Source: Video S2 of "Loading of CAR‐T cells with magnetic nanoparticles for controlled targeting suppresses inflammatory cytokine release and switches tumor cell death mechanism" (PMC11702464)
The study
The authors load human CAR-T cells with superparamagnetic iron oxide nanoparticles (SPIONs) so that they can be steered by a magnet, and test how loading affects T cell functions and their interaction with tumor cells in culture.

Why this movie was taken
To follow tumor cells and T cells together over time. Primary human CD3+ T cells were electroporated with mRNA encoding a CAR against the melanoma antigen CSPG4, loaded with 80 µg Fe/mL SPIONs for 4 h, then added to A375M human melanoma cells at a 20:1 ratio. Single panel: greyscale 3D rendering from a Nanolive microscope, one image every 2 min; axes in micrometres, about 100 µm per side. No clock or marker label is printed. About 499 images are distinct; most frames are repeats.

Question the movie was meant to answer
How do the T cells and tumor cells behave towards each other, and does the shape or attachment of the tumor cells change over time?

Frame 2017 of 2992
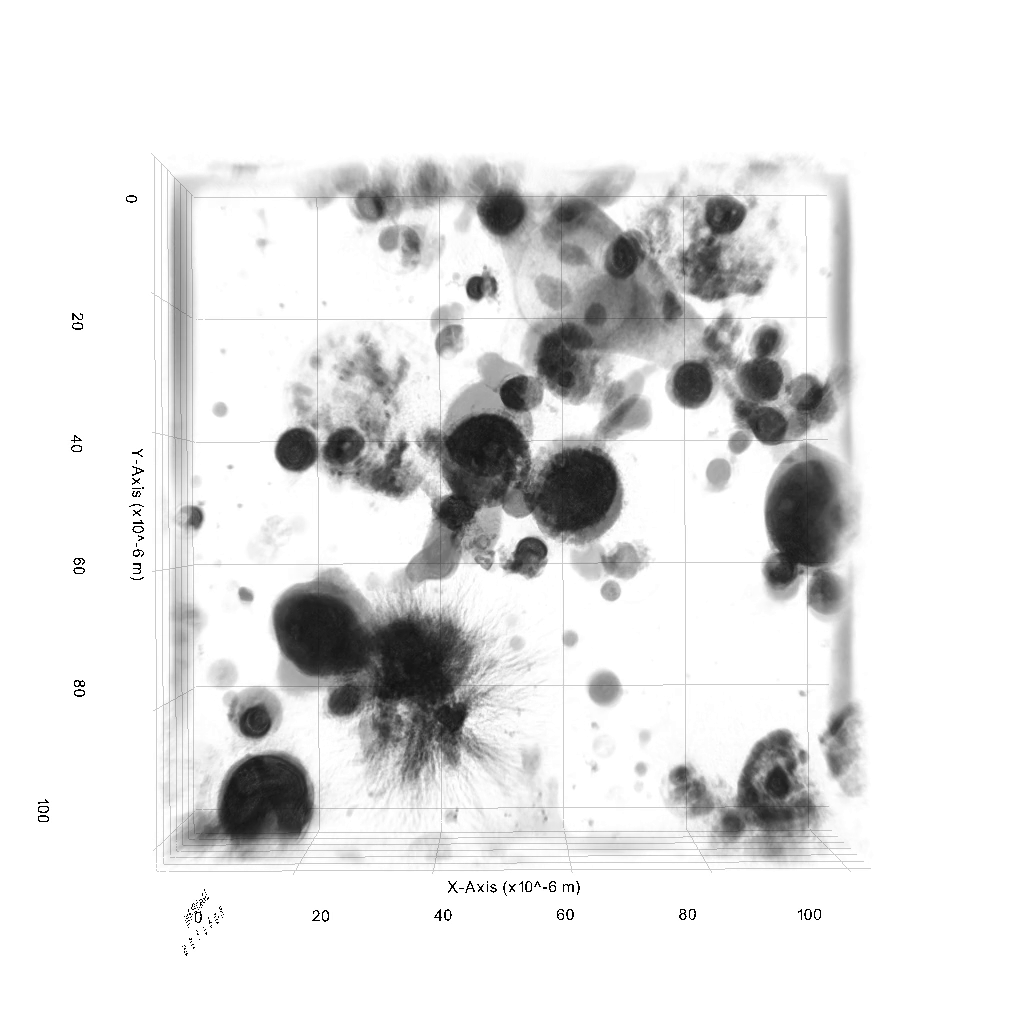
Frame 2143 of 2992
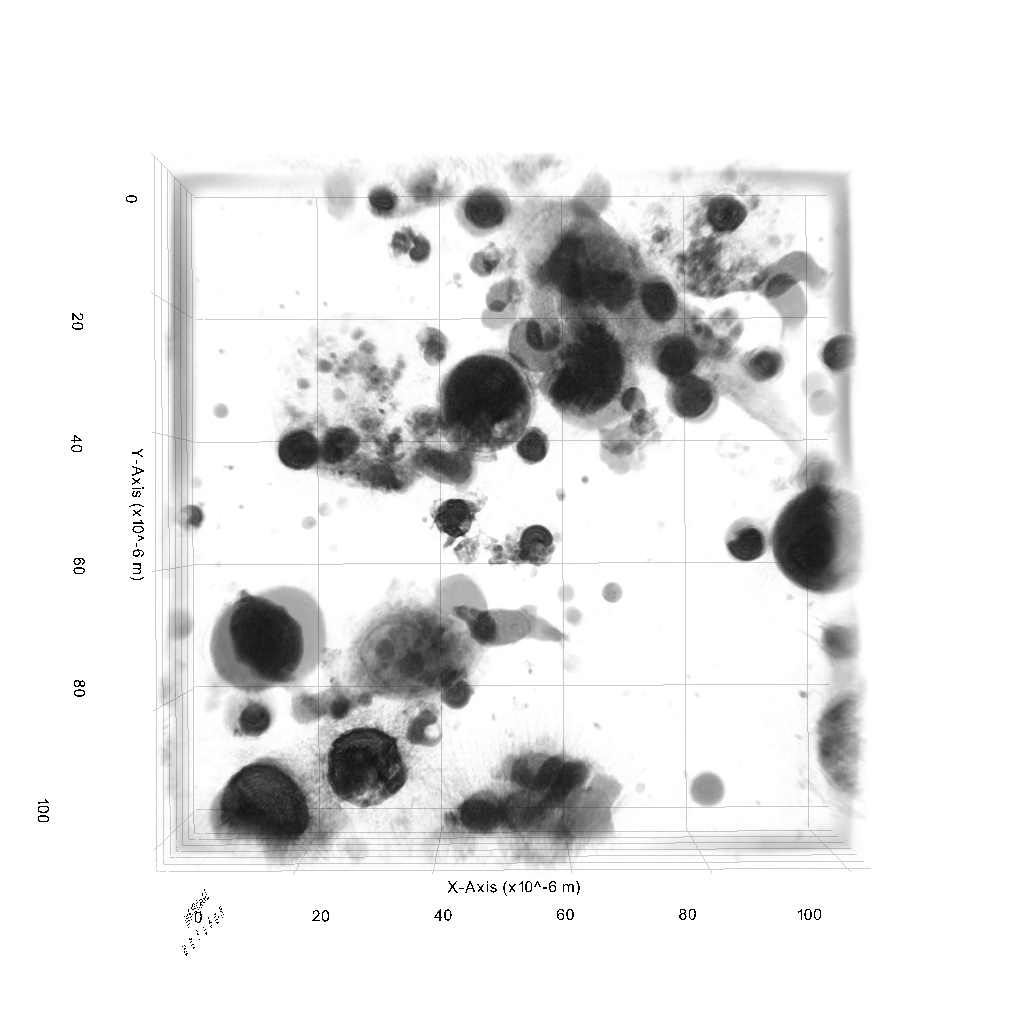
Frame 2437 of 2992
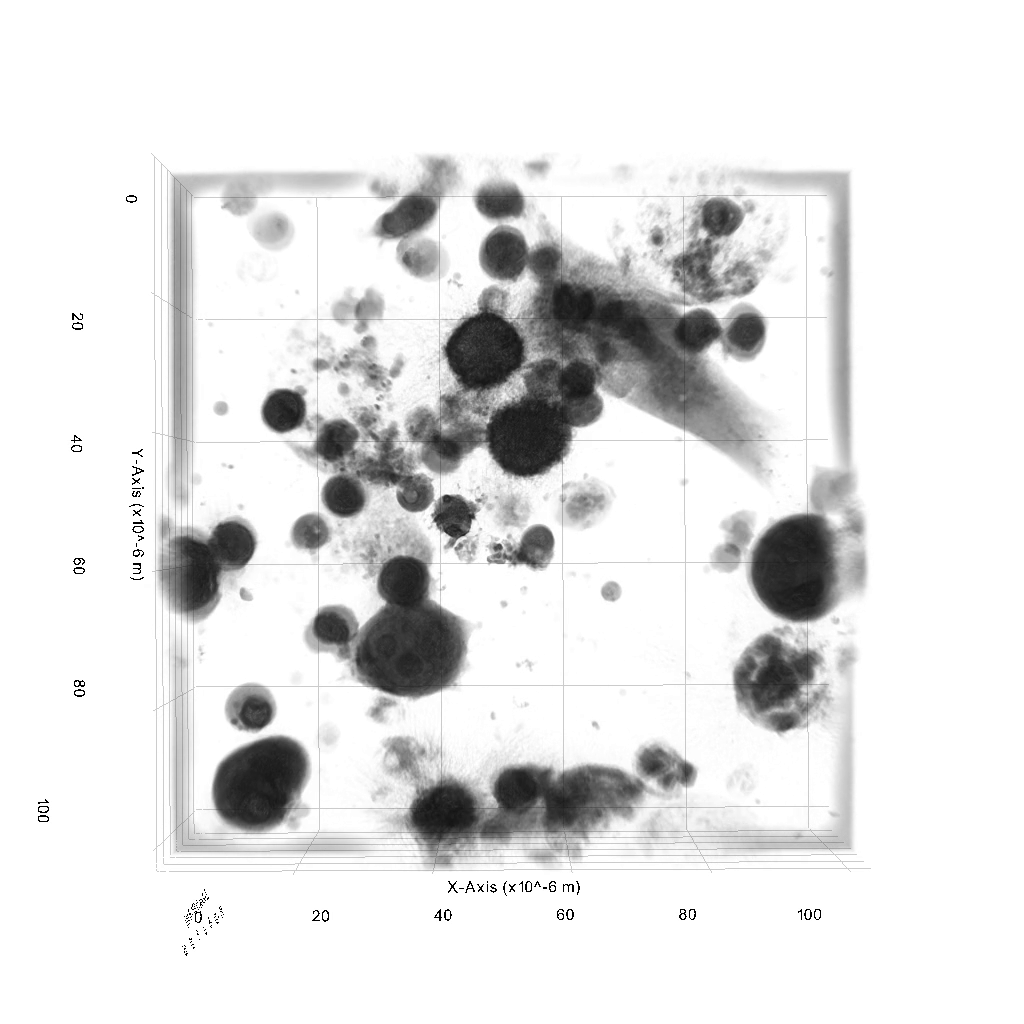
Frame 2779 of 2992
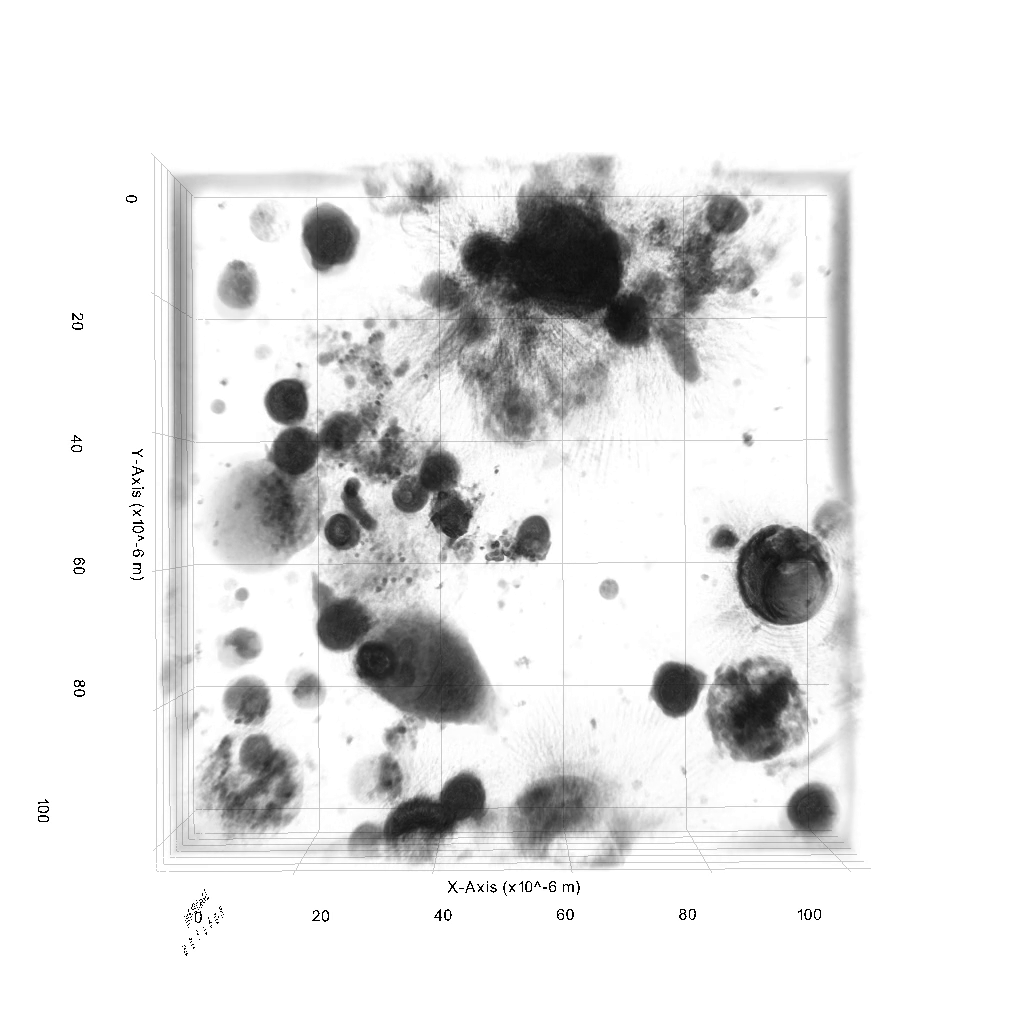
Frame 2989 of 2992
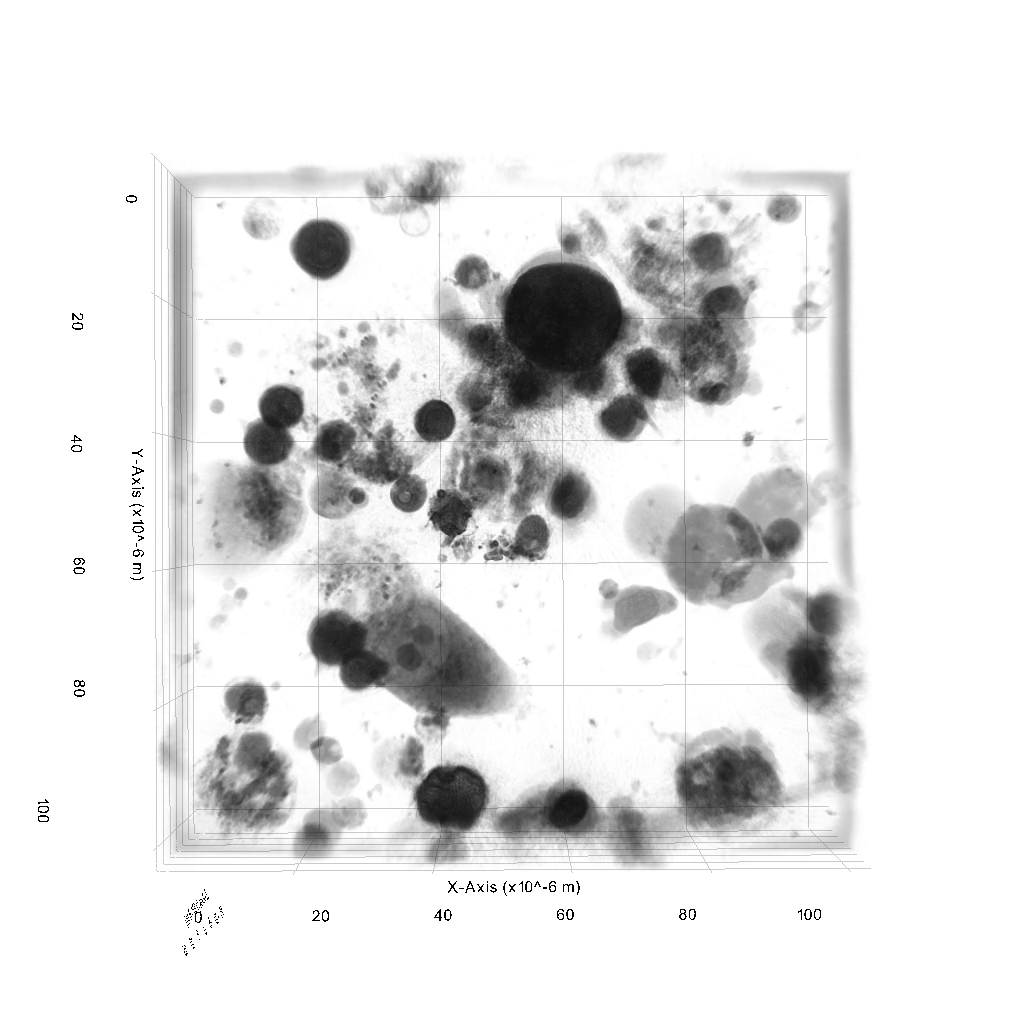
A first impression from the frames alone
Rounded or injured cells sprout halos of fine radial fibres, mostly in the second half of the movie and into space with no earlier cell edge. Frames: dense bodies are nearly smooth until about frame 1879. The lower-left mass then bears long radial spikes at 2017, the central pair has a short fringe at 2220 and a much wider halo at 2306, a broad fan appears below the top mass at 2647-2779, and right-edge bodies are spiky at 2903. Some fibres last only tens of minutes and one spiky cell re-spreads. Established: retraction fibres mark where a spread edge used to be, which does not fit the central pair well because those cells had moved there as spheres. Inference: candidates are filopodia-like probes, rigid late-apoptotic protrusions such as beaded apoptopodia, membrane tethers pulled by departing T cells, or released fibrous material such as DNA or matrix. Their late onset on several cells could mean a shared cue, for instance secreted cytokines or depleted medium. A reconstruction halo around very dense objects is possible, but earlier equally dense spheres lack it.

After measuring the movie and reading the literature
Hairy halos around dying cells, possibly imaging artefact
In one label-free 3D movie of engineered T cells attacking melanoma cells, fine radial streaks appear around dense rounded cells at six sites, and in four of six patches measured their pattern was largely lost within a few images, so an imaging error is somewhat more likely than real cell hairs, but the test that would decide it cannot be run on this video.

The deciding test, raw slices or holograms, cannot be run on this video, and one test of my reading came out against it: halo strength did not follow interior disorder frame by frame in three of four bodies, including both haloed ones, though the index is poor. What follows is a leaning.

When CAR-T cells attack the melanoma cells here, many tumor cells round into dense spheres and some break up. Fine radial streaks are visible at six sites: the lower-left mass, central pair, top mass, right-edge cell, a dense body over a spread cell at 1676-1751 and beside the top-right clump at 1451. They reach about 10-15 um. Two of six precede frame 1879, so the proposed late, shared onset is not supported.

Are they cell structures? Anchored fibres should persist between images. Streak texture correlated at 0.30-0.65 between kept frames and fell to 0.18-0.25 by lag 5 in four of six patches; the other two held 0.62 and 0.43, while debris held 0.90 and 0.52. Most patches thus speak against anchored retraction fibres or an apoptotic footprint, but not against mobile protrusions, and faint contrast or core movement could lower the values. The streaks overlie medium, T cells and a spread cell, pointing to a dense body.

At three of six sites bodies look wrong inside: ring contours, wedge-shaped bites, or a pale void with rim and cross-hatching. In the right-edge cell, interior texture rose before streaks were visible. But a void and faint rings also occur without halos. A review states that tomography's weak-scattering approximations fail at large index variation; that this causes these streaks is my inference.

Also against an artefact: gradual onset and hair-like streaks at lower left, equally dark spheres that look smooth, and no consistent link of halo index to darkness. I put artefact at about 60% and real dynamic protrusions at about 17%.

The mock movie shows no halos in the frames viewed but has few dense bodies and different rendering, so it is not a fair control. The source text and supplement passages read do not describe fibres and Figure 5 shows none. Figure S7, the still-image counterpart, could not be opened. An actin or membrane dye with raw slices would settle it.

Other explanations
(a) Real dynamic protrusions of dying cells (filopodia-like, apoptopodia), about 17%. For: gradual onset, hair-like look, fast remodelling would also lower correlation. Against: no single fibre seen to grow, no beads resolved, odd interiors. Test needed: actin or membrane dye; not possible here.
(b) Retraction fibres or apoptotic footprint, about 10%. For: common in rounding and dying cells; 2 of 6 patches persist. Against: these are anchored, but 4 of 6 patches decorrelate; the central bodies were already spheres earlier. The former footprint was not measured.
(c) Released DNA or matrix, or T cell tethers, about 8%. For: lysis and T cell contact nearby. Against: radial order centred on dense bodies. Test needed: DNA dye or DNase; not possible here.
(d) Compression or rendering only, about 5%. Against: centred on objects; blank patch SD about 1 in 10 of 11 frames (3.4 in one).
Shared late cue: not supported, as 2 of 6 sites are earlier than the proposed onset; otherwise untested.

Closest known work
Nearest for my reading: PMC13559529 (opened by keyword), a review of optical diffraction tomography. Same: approximations fail when index variation is too large; boundary artefacts named. Differs: no radial streaks around dying cells in the passages read. What is left is only the pattern itself, a likely technical case.
Nearest for a biological reading: PMC12528690 (opened by keyword), actin-rich apoptotic footprint; differs by being anchored. PMC10165398 (opened by keyword), retraction fibres in rounding HeLa cells; differs by lying within the earlier spread area.
PMC4490561 (abstract only), beaded apoptotic protrusions in monocytes; no beads resolved here.

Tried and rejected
First halo detector returned nothing. Its faster version, a radial-against-tangential gradient index, did not single out the known halos (top hit was not a halo), so it is not used for timing. Fixed-patch texture over time was dominated by grid, debris and passing cells. First correlation test was contaminated by grid and debris: its central patch gave 0.96, equal to debris, because it contained debris; replaced by a check. Halo index failed to separate a smooth sphere from a haloed cell. Claim dropped: that density was shown by measurement not to predict halos; it rests on the eye. Kept frames 5 apart were never identical, so the file's repeat structure and times are uncertain.

